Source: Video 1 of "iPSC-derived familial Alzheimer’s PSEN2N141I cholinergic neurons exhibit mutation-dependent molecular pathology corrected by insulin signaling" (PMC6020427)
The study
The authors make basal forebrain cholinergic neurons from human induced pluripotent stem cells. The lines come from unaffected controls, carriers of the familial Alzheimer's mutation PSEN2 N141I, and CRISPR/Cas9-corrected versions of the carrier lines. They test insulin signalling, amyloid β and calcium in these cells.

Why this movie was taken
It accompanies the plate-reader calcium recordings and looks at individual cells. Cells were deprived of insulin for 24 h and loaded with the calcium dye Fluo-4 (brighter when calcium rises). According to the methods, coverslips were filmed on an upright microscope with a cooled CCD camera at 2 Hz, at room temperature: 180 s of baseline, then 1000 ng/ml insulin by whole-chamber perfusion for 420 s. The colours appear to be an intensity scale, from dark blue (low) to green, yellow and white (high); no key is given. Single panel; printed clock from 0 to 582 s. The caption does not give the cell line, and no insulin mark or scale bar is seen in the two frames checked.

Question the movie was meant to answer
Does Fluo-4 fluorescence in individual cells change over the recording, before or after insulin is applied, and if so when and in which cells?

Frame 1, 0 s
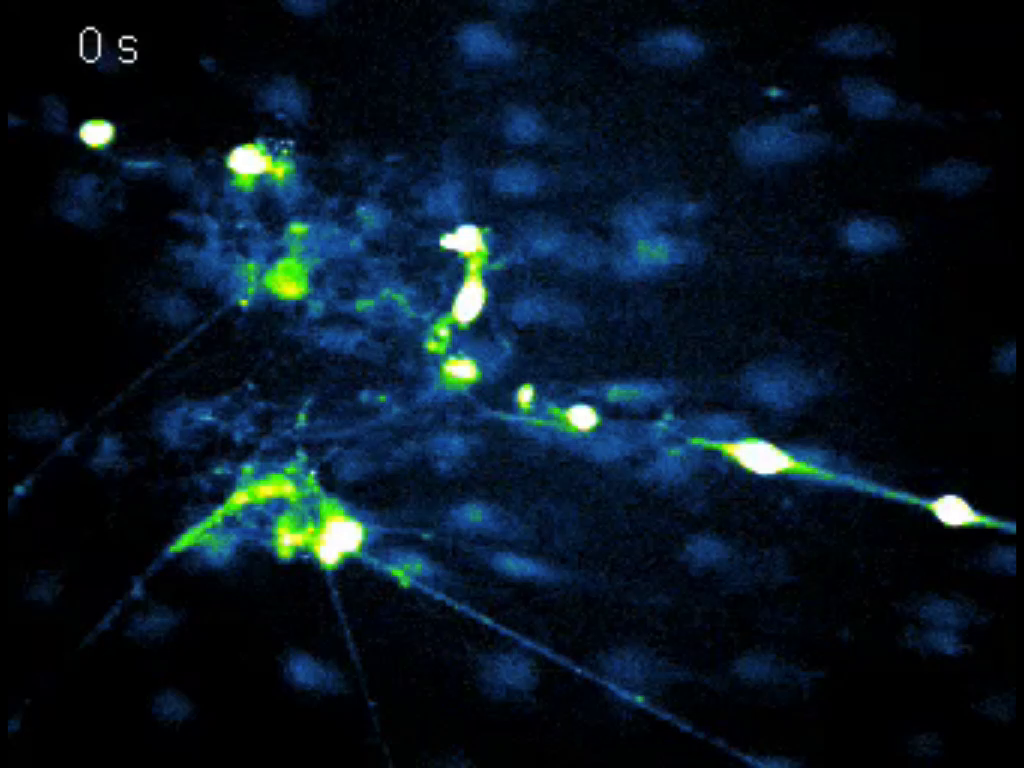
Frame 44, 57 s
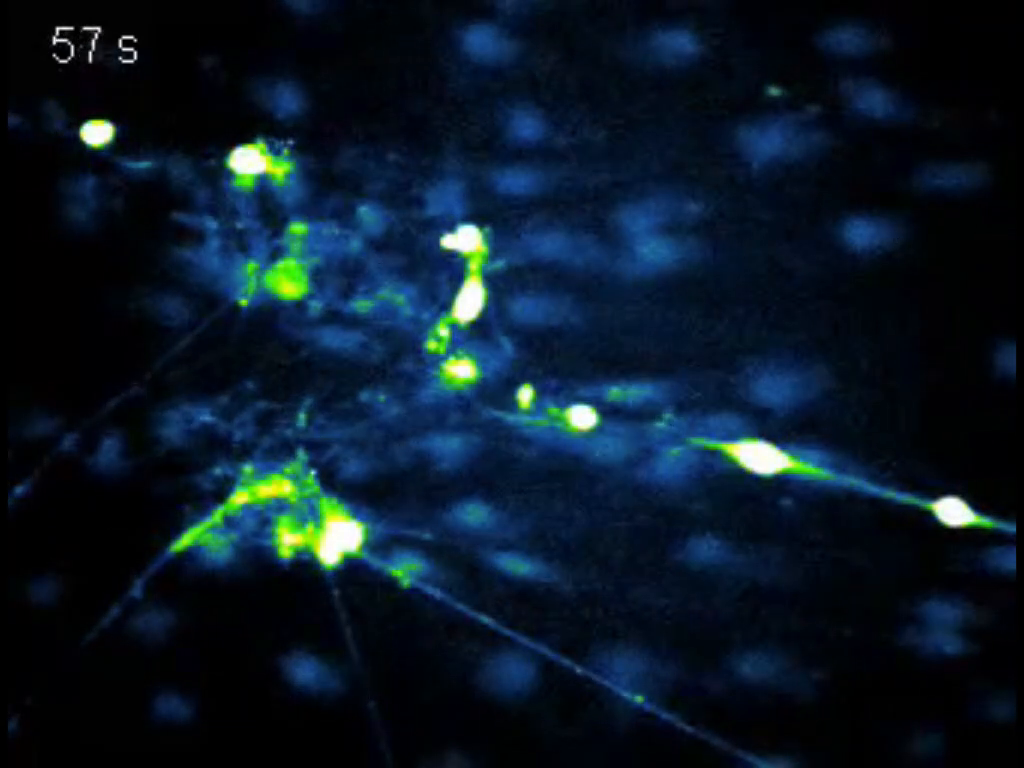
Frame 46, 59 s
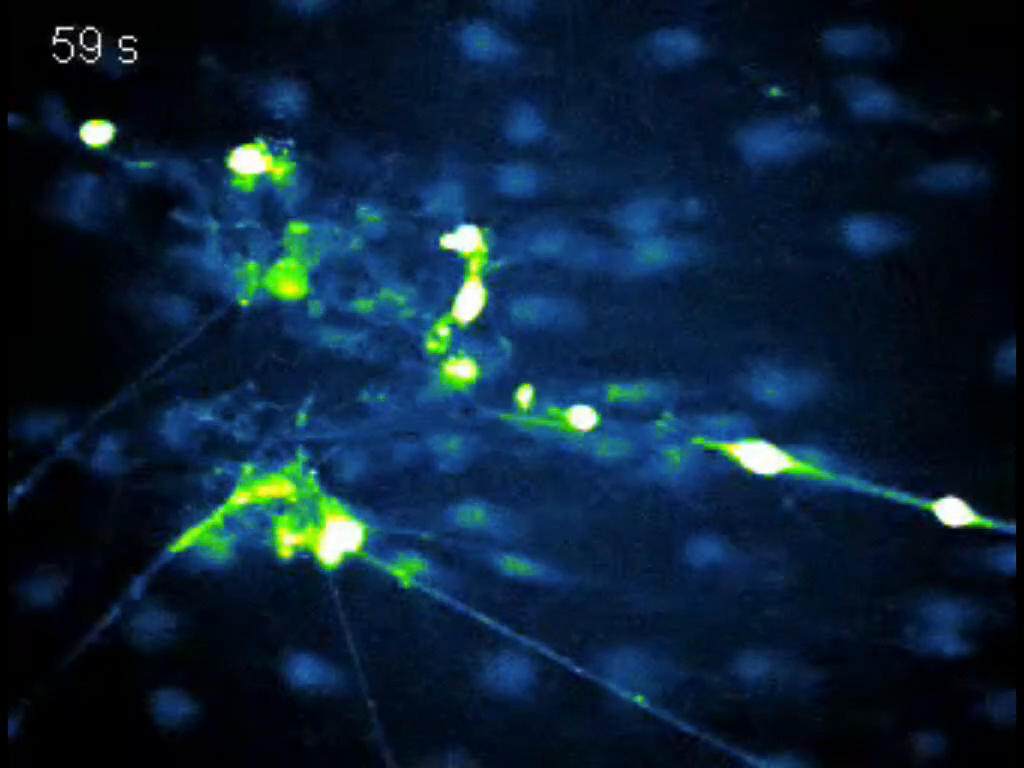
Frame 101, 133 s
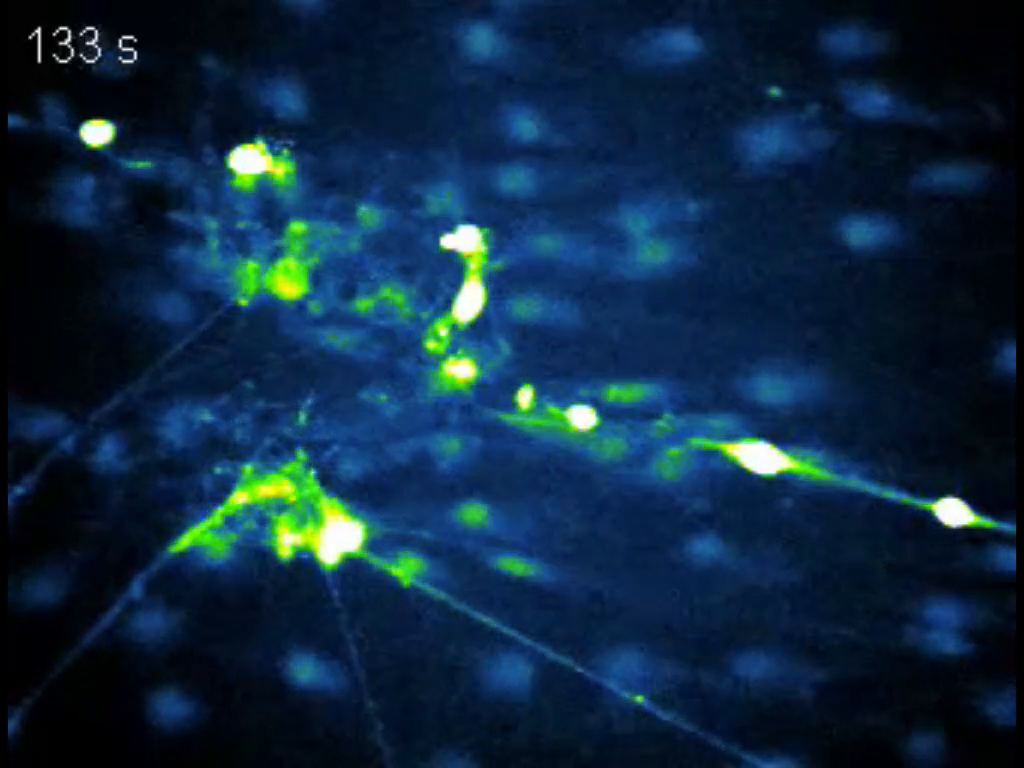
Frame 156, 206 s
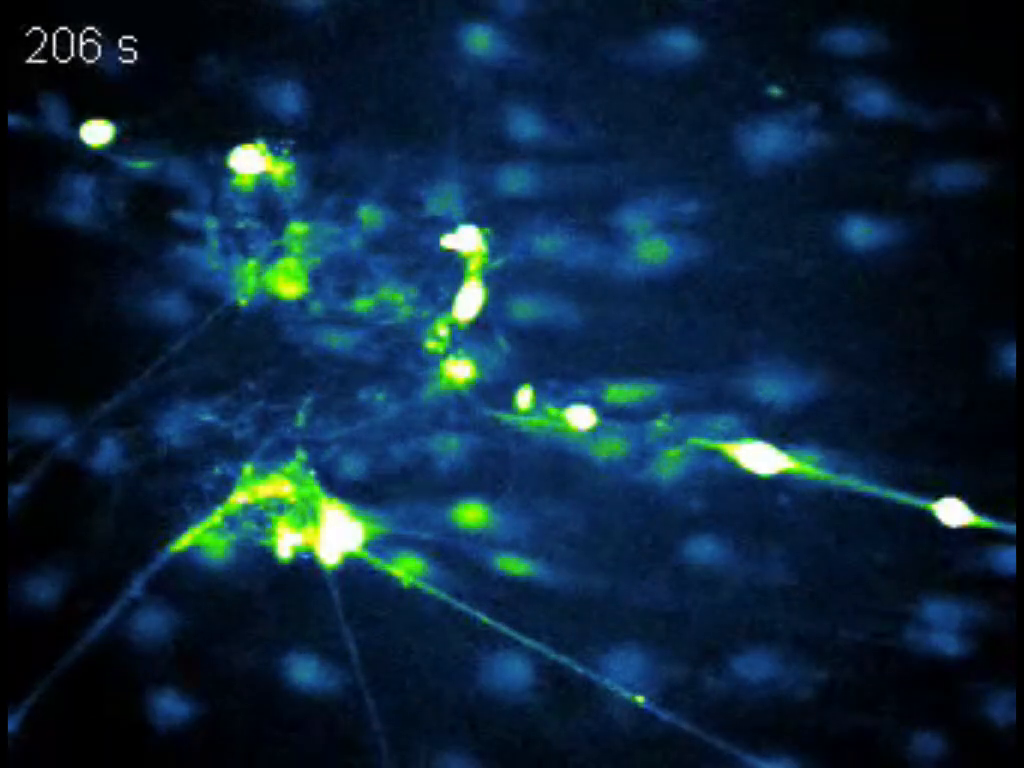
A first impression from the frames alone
Large calcium transients are absent before about 180 s, then occur asynchronously for the next 400 s. The notes count no large transient before about 180 s and about forty afterwards. If those forty were spread at a constant rate, roughly eighteen would be expected in the first 180 s, so sparse sampling is a poor explanation for the silence. The cells did not rise together. Each rose and recovered over tens of seconds at its own time, so a whole-well average would show a slow shift rather than this turnover. Inference: insulin, flow or another change at about 180 s may raise the probability that single cells release calcium, instead of driving one common rise. Slow warming-up of spontaneous activity during imaging is an alternative.

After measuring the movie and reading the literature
Cells light up one by one after insulin
In one filmed dish, none of about 80 measurable cells showed a large calcium surge in the first three minutes, and after the time the authors give for adding insulin 31 of 84 surged, each at its own moment over the next five minutes, a pattern the paper already plots.

The test that would show insulin is the cause, the same perfusion without insulin, cannot be made here: the paper has one movie and one field. What can be tested is the timing, and the first reader had it right.

I chose 84 unsaturated spots from frames before insulin, so that the choice could not favour cells that light up later. They gave 37 large calcium events in 31 spots, and none of the 37 began in the first 180 s. Two other ways of choosing spots agreed: 0 of 33 and 0 of 41. In the 41-event set, a constant rate would give such a silence by chance about 3 times in ten million, and the best change point is 180 s, with 160 s still allowed. Event shapes planted in the quiet period were recovered in at least 95% of trials, even at half height and across the brightness step at 58 s. That step lifts empty background as well as cells and looks optical.

The baseline is not wholly quiet. 51 of the 84 spots creep upward before 180 s, and at the loosest threshold 3 of 50 small events start early. The claim therefore holds for large transients only.

Each event lasts tens of seconds, and 28 of 34 responding cells had only one. There is no sweep across the field, and neighbours do not fire together. Onsets end at 476 s, so the active period is about 300 s, not 400 s.

The paper already plots this. Figure 4c shows single-cell traces with this field as inset, an arrow for insulin at 180 s, a baseline without large peaks, and separate peaks afterwards. Methods give the same schedule. The text offers it as visual corroboration and does not discuss the stagger.

The cause is inference. The solution change at 180 s is the likeliest trigger, and insulin its likeliest ingredient, at about even odds overall. Flow alone evokes calcium transients in cultured astrocytes, and the dim cells here are unidentified. Activity building up by itself is also possible, given the early creep. Vehicle in the plate reader (Fig. 4b) does not reproduce chamber flow.

Delayed and uneven single-cell responses to a perfused agonist are ordinary elsewhere. One contrast remains: whole wells jump within seconds of insulin in Figure 4a, while the averaged trace here climbs over about two minutes. Different delivery may explain it. A coverslip perfused with vehicle would separate these readings.

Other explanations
1. Flow, shear, temperature or medium change at perfusion (about 25%). For: same timing; cultured astrocytes answer low and moderate flow with transient calcium rises (PMC11167526); background falls after about 180 s, which could be washout of outside dye (inference). Against: many first responses come 100-280 s late; no upstream-to-downstream order. Not tested by any vehicle movie.
2. Spontaneous activity building up with time or light (about 25%). For: 51 of 84 spots creep up before 180 s; an unperfused movie is missing. Against: 0 of 37 large events before 180 s; best change point at 180 s; after 180 s the onset rate does not clearly keep climbing (KS p 0.38 against uniform to 480 s).
3. Detection artefact from display clipping, spot choice or the 58 s step (<2%). Against: injected events recovered at 95-100%; same result with spots chosen before any event; Fig. 4c, presumably from raw data, agrees.
Separate question, not exclusive of the above: spread from cell to cell (about 5%). Against: no gradient or neighbour clustering among 41 events; small coupled groups not excluded.

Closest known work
PMC6020427 (source; opened): nearest, the same recording plotted per cell in Fig. 4c. Left as new: only a count (31 of 84), the absence of spatial order, and the words for the stagger.
PMC4387530 (opened by passages): perfused ATP on a uniform urothelial sheet gives immediate, delayed and absent responses in single cells; same kind of unevenness, other cells and agonist.
PMC11167526 (opened by passages): flow alone evokes calcium transients in cultured astrocytes; supports the flow rival.
PMC5660456 (opened by passages): same lines and protocol, markers and patch clamp; no insulin calcium imaging in the passages read.
PMC3249454 (opened by passages): insulin suppresses ghrelin-evoked calcium in hypothalamic neurons; opposite direction.

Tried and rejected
Display gain or the 58 s step hiding early events: rejected by injected events. Bias from choosing spots that later light up: rejected, same silence with spots chosen before 180 s. Drift or repeated frames: rejected. Travelling wave or neighbour recruitment: not found. The 58 s step as the true start of activity: it lifts empty background too, and no large event follows for about 120 s. A wholly quiet baseline: not supported, 51 of 84 spots creep up. Six searches for insulin-evoked calcium signals found no direct match, weak evidence since only titles and abstracts are matched.

